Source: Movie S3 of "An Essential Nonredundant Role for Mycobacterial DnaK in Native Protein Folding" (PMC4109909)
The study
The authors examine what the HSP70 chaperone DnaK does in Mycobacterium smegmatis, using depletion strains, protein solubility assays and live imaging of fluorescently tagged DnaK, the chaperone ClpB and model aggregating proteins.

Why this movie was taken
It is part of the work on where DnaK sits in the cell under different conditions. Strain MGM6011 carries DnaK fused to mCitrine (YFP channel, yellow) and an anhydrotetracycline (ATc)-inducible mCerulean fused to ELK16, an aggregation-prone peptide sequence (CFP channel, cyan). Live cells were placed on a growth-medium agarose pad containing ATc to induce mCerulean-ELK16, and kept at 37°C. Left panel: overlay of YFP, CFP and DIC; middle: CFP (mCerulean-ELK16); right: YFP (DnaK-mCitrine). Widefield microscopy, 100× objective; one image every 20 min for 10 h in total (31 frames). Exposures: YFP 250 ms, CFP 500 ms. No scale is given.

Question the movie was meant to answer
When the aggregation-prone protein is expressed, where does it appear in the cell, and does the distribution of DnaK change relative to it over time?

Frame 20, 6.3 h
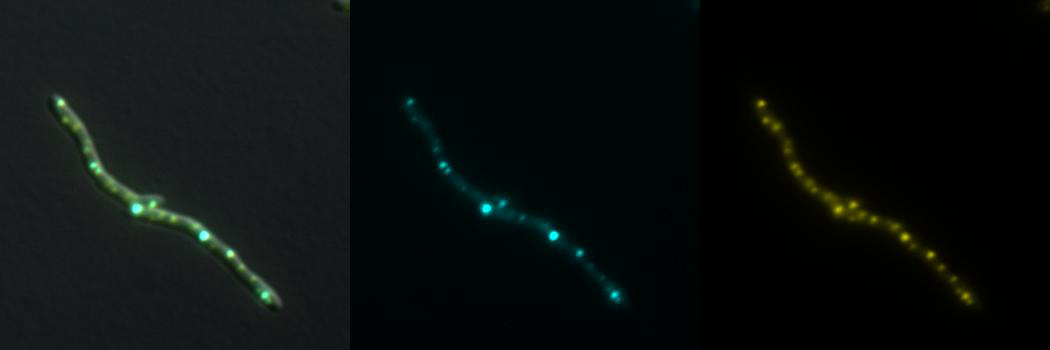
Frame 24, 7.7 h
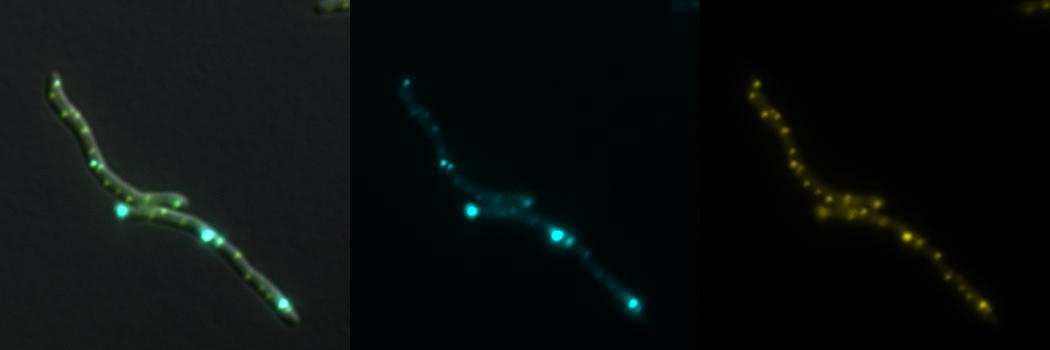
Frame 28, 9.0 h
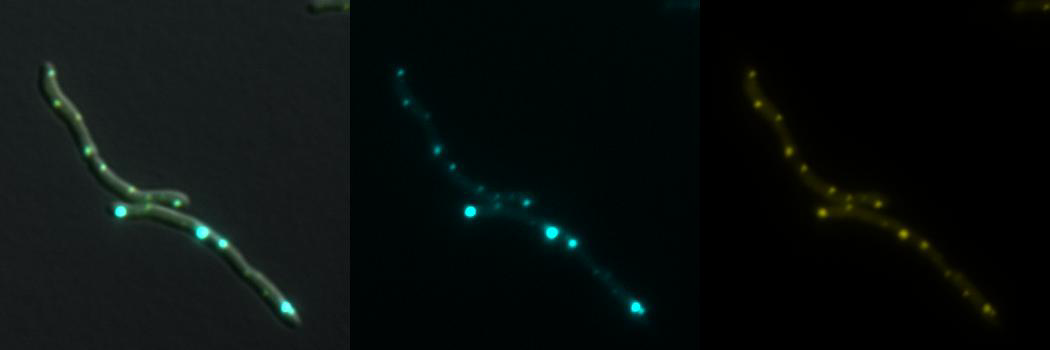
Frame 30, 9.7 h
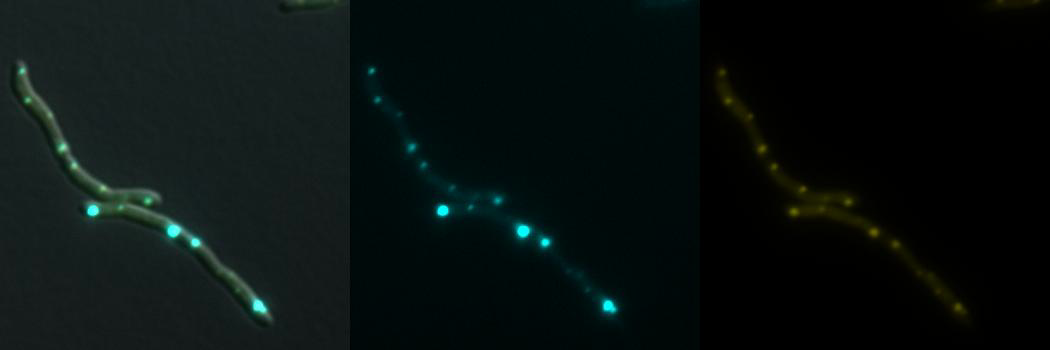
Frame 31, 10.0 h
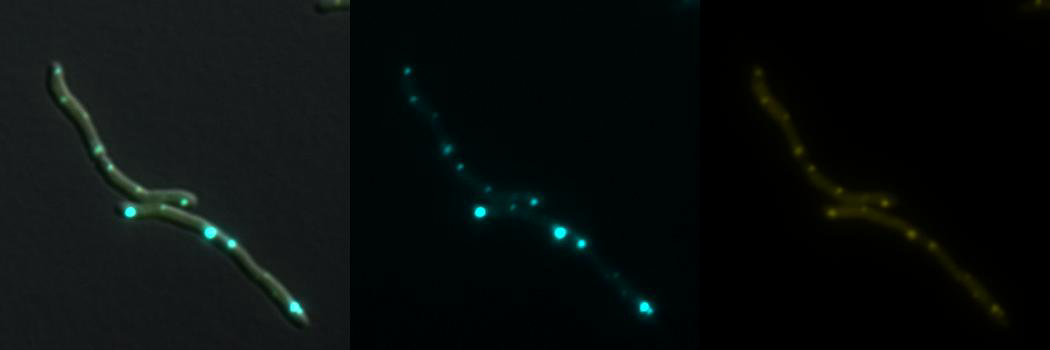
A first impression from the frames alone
Close ELK16 pairs in both daughters move apart together as growth stops. Seen: two ELK16 foci in the lightly burdened daughter stay side by side through most of 5.7-8.0 h without clearly merging for good. By 8.3 h their separation has roughly doubled, and they stay apart to 10.0 h. In the burdened daughter the body deposit and its neighbour, closest at 7.7-8.0 h, also separate steadily until about 9.3 h. Elongation had already stopped or was stopping, so growth cannot easily explain the spreading. The many dim DnaK puncta become scarce in the same interval. Inference: the cell interior may rearrange at arrest, for example by nucleoid compaction or re-spreading that pushes assemblies into separate DNA-free gaps, or by loss of whatever held the pairs together. The notes describe only the pair in the burdened daughter and do not link it to the other cell.

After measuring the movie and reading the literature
Two pairs of protein clumps part near arrest
In one pair of sister mycobacterial cells, two of three close pairs of protein clumps moved from about 0.5-0.9 to about 1.5 micrometres apart while the cells stopped lengthening, but whether stopping caused it is untested and ordinary clump movement explains it at least as well.

The tests that would show a cause - a chromosome label, imposed arrest, many cells, fast z-stacks - cannot be run on these files. The one test available, whether large relative movements are commoner at arrest, came out against: 1 of 8 pair-intervals around arrest and 1 of 12 during growth.

What is seen is real. Mycobacteria made to produce an aggregating protein gather it into bright deposits. In one pair of sister cells, 2 of 3 close doublets parted as growth stopped. In the lightly burdened sister two deposits sat 6-8.5 px apart for eight frames, reached 18 px at 8.3 h and settled near 22 px. In the burdened sister a large deposit and its neighbour went from 14 to 24 px between 7.7 and 9.3 h; the unsaturated DnaK channel gives the same curve. Brightness continuity makes a swap unlikely. On the scale of the sibling movies both end near 1.5 um. The third doublet, at the burdened cell's pole, stayed at 7-9 px.

The timing is as reported. Tip-to-tip length grew about 10 px per frame, then 7, 4, 6, 2 and none, and aggregate signal stopped rising at 8.0 h. Residual lengthening is too small to part the pairs. All 8 pair-intervals at 7.7-9.0 h are outward, against 3 of 12 before, though intervals are not independent and the window was pre-chosen. Afterwards deposits barely move, and many DnaK puncta have gone.

The shared cause is not established. The burdened pair had been about 30 px apart and closed by 12 px in one interval while still growing, so its reopening is no larger than its own ordinary movement. A pair at the light doublet's position was 13-19 px apart earlier, if it is the same one. Foci did not become newly regular at arrest. Ordinary shuffling frozen at its last position is the best-supported account, about 50%; an arrest-linked rearrangement about 30%, nucleoid-driven about 15%.

The nucleoid idea is plausible by analogy only: E. coli aggregates diffuse around the nucleoid, B. subtilis aggregates become mobile when the chromosome condenses (the nearest known result), and starved M. smegmatis becomes multi-nucleoided. The source paper uses this movie to show DnaK moving to immobile central aggregates; its Fig 6A has separated pairs at 20 h without comment. None of four other movies carries the aggregating protein.

Verdict: a confirmed movement in two doublets of one cell family, cause untested.

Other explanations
1. Arrest-linked internal rearrangement of any kind: about 30%; specifically nucleoid-driven about 15%. For: timing in both sisters, 8 of 8 outward intervals, spreading with little elongation, puncta loss in the same hour, B. subtilis precedent, beaded log-phase Hoechst stain. Against: no DNA label, 1 of 3 doublets unaffected, large steps no commoner than in growth, different kinetics, n = one family.
2. Stretching by residual growth, about 5%: both cells together gain about 6 px in f25-26 while the light pair alone gains 9.8 px; mycobacterial polar growth (established knowledge) would not stretch mid-body.
3. Identity swap or fusion shifting a centroid, about 7%: a dim satellite (about 1600) joins the burdened neighbour (15769 to 17800) at f25-26, predicting about 1 px shift against about 9 seen; intensity continuity argues against a swap in the light cell. 20-min sampling cannot exclude a swap.
4. Pair already apart in depth or across the width, about 5%: the light pair lay partly oblique before; 22 px exceeds the ~11 px cell width, so most of the final distance is axial. No z-stack.
5. Drift, display or saturation, about 1%: two channels agree where both resolve the pair; pair distances cancel drift.
6. Light damage as cause of arrest: YFP total falls 267 to 154 over f22-31. Possible, but concerns why arrest occurred; untested.

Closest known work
Nearest opened: PMC10536567, B. subtilis aggregates become highly mobile as the chromosome condenses in early sporulation. Same: aggregate motion changes as growth ends. Differs: organism, sporulation, a direct developmental cue. Left as new: only the description of 2 of 3 aggregate doublets parting near arrest in one M. smegmatis family.
PMC3636022 (opened): E. coli aggregates diffuse passively, confined by nucleoid crowding; supports shuffling, no arrest.
PMC4909757 (opened): starved M. smegmatis becomes multi-nucleoided, with compacted chromosomes in its model; over hours in saline, no aggregates.
PMC4109909 (opened): source paper, dynamic DnaK foci then immobile aggregates.
Not opened, abstracts only: PMC5081680 (starved M. smegmatis compacts chromosomes), PMC4488752 (drug-induced nucleoid changes in E. coli), PMC5966378 (nucleoid exclusion of DnaK complexes in E. coli). Schramm 2019 on Caulobacter seen only as a reference title. Searches reached open papers by title and abstract only.

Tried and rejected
Against the reading: (a) third doublet stays at 7-9 px; (b) large steps 1 of 12 in growth versus 1 of 8 around arrest; (c) burdened pair closed by 11.7 px just before; (d) a pair at the light position was 13.6, 18.7, 12.9, 13.3 px apart at f14-17, so wide spacing may have occurred in growth (identity uncertain); (e) spacing regularity: light-cell foci were already regular at f24 (CV 0.31, p 0.004; 0.18-0.25 after arrest, p 0.002-0.005) and the burdened cell did not become more regular (CV 0.31 at f24, 0.35-0.43 later), so no new lattice at arrest; (f) YFP tracker could not resolve the light pair at f24-25. Satellite fusion rejected as too small a shift. Whole-movie offset matching is growth-confounded before arrest and only a rough guide.

